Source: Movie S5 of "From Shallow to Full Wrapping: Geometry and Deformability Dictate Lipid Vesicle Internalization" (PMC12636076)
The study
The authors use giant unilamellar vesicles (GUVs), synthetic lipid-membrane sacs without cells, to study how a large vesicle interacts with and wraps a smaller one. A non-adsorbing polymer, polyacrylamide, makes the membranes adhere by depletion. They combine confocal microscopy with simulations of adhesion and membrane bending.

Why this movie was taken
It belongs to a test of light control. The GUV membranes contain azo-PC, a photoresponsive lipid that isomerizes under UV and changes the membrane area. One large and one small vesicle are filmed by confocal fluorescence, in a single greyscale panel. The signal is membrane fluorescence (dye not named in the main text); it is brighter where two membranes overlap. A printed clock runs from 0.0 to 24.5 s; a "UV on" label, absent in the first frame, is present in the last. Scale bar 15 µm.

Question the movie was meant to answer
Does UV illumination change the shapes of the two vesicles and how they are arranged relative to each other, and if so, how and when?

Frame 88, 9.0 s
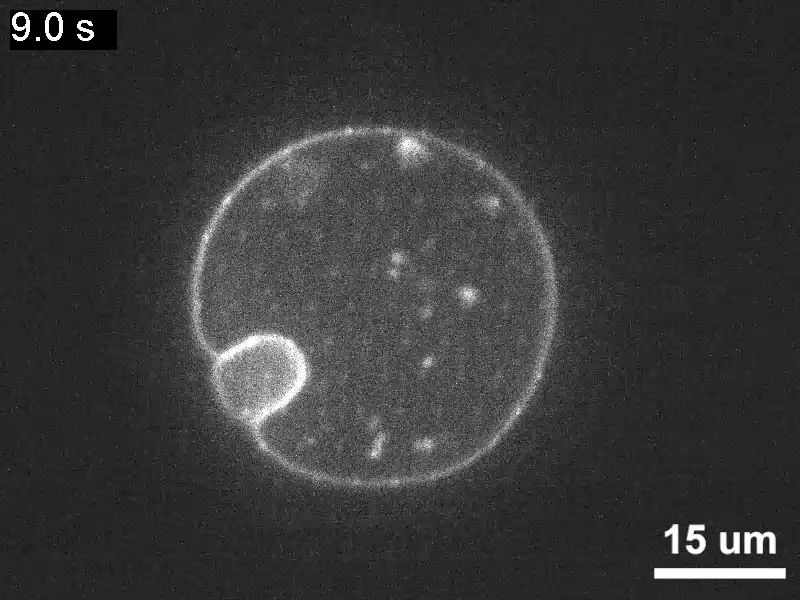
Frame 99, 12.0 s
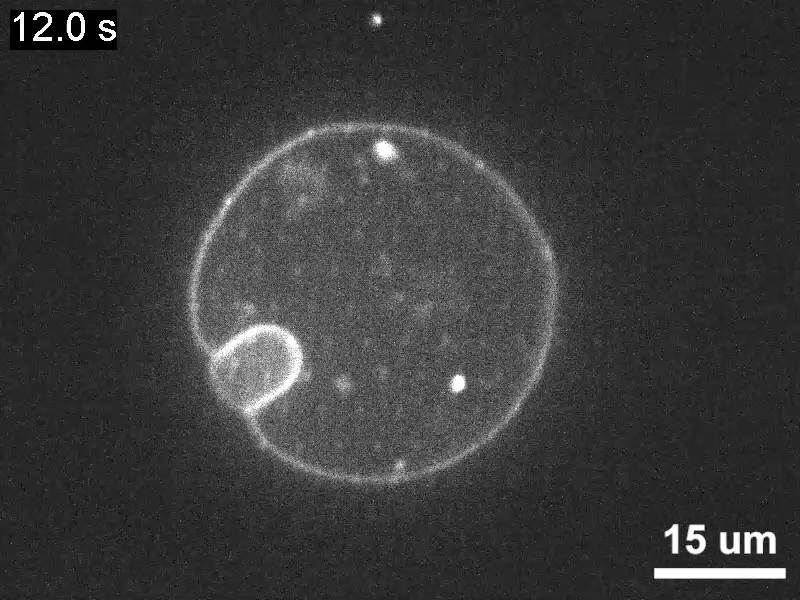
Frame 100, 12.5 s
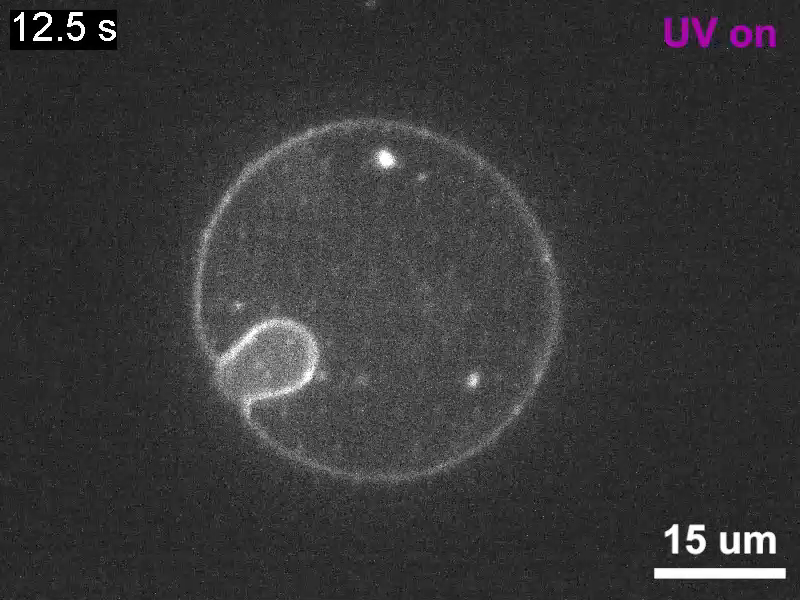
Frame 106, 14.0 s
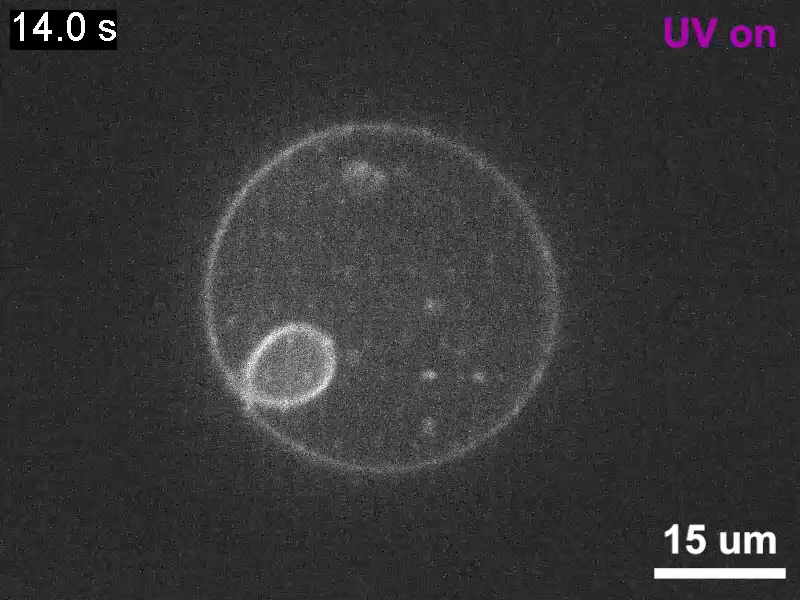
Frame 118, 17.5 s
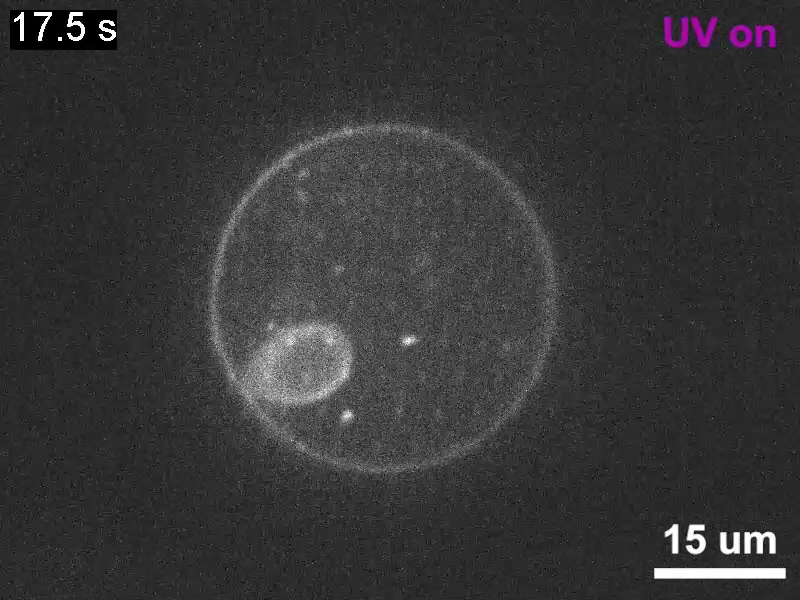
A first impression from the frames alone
Stalled wrapping goes to apparent engulfment in about 1-1.5 s of UV, through a stretched teardrop. Seen: for 12 s the pair stays partly wrapped with no net inward progress. In the first labelled frame the opening narrows, the inner end moves inward while the outer cap stays near the wall, and the small vesicle becomes a teardrop. By 13.5 s it is a rounded body with a bright rim all round. Established: azo-PC expands under UV, and water crosses bilayers too slowly to change volume much in this time. Inference: UV releases a tension-limited state. The teardrop suggests that the small vesicle's own new slack matters as well, because a taut small sphere would be wrapped without stretching. The route, stretch first and round up after the neck closes, is less expected than the outcome.

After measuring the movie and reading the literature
UV swallowing is real, quick, and already shown
In one filmed pair, a large lipid sac swallows a small one within about 1.5 seconds of UV light through a teardrop shape, but the paper already shows this and two pairs filmed without UV pass through the same kind of shape.

The tests needed for the cause, azo-free pairs under UV and azo-PC in one vesicle only, are not in these movies. What follows rests on one pair that is fully wrapped under UV.

A small vesicle sits in a deep pocket of a large one and gets no deeper until UV is on. From 5.5 to 12 s its inner end shows no trend and the pocket's mouth stays 7.3-8.2 um wide. Onset can be checked without the printed label: the background rises and the wall signal nearly halves at frame 100, with a small rise already in frame 99.

Wrapping then completes at once. The mouth is 5.5 um in the first labelled image and narrower in the next; by 13.5 s one membrane crossing remains near the wall, and the inner end has advanced about 3 um. The change spans two or three images, about 1-1.5 s. The teardrop is measurable: the outer end goes from wider than the inner end (ratio 1.13-1.27) to narrower (0.87, later 0.66). Stretching as such is weak: aspect ratio 1.35 against 1.18-1.31 before UV. Nor does rounding last, since the body is longest at the end.

Relief of an area limit in the large vesicle fits well. A sphere estimate asks for about 2% of its area, the authors estimate a 3% gain, and such membranes respond with a 525 ms time constant. That the small vesicle's new slack matters is inferred by the reader and not supported. Its reduced volume at frame 100 lies within the earlier scatter, although a change of a few percent would be missed. The decisive comparison comes from pairs without UV. In S3, with a nearly spherical small vesicle (reduced volume 0.98), the aspect ratio rises from 1.08 to 1.22 and the taper from 1.12 to 0.71, before it rounds up to 1.06 (a first, faulty contour had missed this). S2 also tapers, though it starts long. Their speeds differ: about 0.5 s by eye in S3 and about 2 s in S2. The other UV movie responds at onset but stops at deep wrapping.

The paper reports the outcome and mechanism, prints what looks like the teardrop frame in Fig 4B, and shows the tapered stage without UV in Fig 3B. Seconds-scale UV engulfment is published for condensate droplets. What remains is a closure time from one pair, which the figure's clock hides because it seems to start 2 s before UV. The observation is sound but ordinary.

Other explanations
1. The small vesicle's own UV-made slack causes the teardrop (the reader's inference). For: it is longer by 22.5 s, aspect ratio 1.8, axisymmetric nu about 0.90-0.91. Against: at frame 100 nu is 0.95, inside the pre-UV scatter of 0.91-0.97, and the nearly spherical S3 vesicle stretches and tapers without UV, against the premise that a taut sphere is wrapped without stretching. As a necessary cause about 6%; a minor contribution is not excluded, because an area change of a few percent is below the scatter.
2. Tilt or refocus of an already wrapped vesicle. For: focus drifts later. Against: a bare cap and two contact kinks are sharp before UV, and the mouth narrows stepwise with a sharp rim. No z-stack exists. About 5%.
3. Coincidence with spontaneous completion, or lamp heating or photodamage. For: no azo-free control. Against: stable plateau, response within one image, S4 responding at onset, reversible S4 cycles (Fig S6A). About 9% together.
4. Label or display artefact: ruled out, since the intensity step matches the label.

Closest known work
Nearest: PMC12636076 (source, opened): same pair, outcome and teardrop image. Left over: only the closure time of about 1-1.5 s in one pair.
PMC11187966 (opened): azo-PC GUVs endocytose condensate droplets under UV in 2-9 s, attributed to membrane and hydrodynamic times. Same trigger and mechanism; the cargo is a droplet without a membrane.
PMC10625111 (opened): azo-PC GUV response time of 525 ms under UV; no engulfment.
PMC9933614 (opened): theory of vesicle wrapping, prolate perpendicular to the membrane past half wrapping; no light, no kinetics.
PMC10214445, PMC9899248, PMC12869388 (search results only, not opened): wrapping of particles, droplets and soft targets.

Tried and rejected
A first contour of S3 cut off the dim outer cap in frames 82-93 and gave aspect ratios of 1.03-1.15 with no stretch. Its overlay was visibly wrong; it was redone with search bands set by hand-read bounding boxes, and the overlay then follows the cap. Surface-area jump of the small vesicle at frame 100: 245 um2 against 235-258 before, not resolved. Large-vesicle radius falls from 177 to 172 px by 14.0 s, but focus drift cannot be separated from area uptake, so it was not used. Contours from frame 111 to about 133 follow an out-of-focus body and were discarded. My earlier wording 'at similar speed' was withdrawn, because S2 closes more slowly.

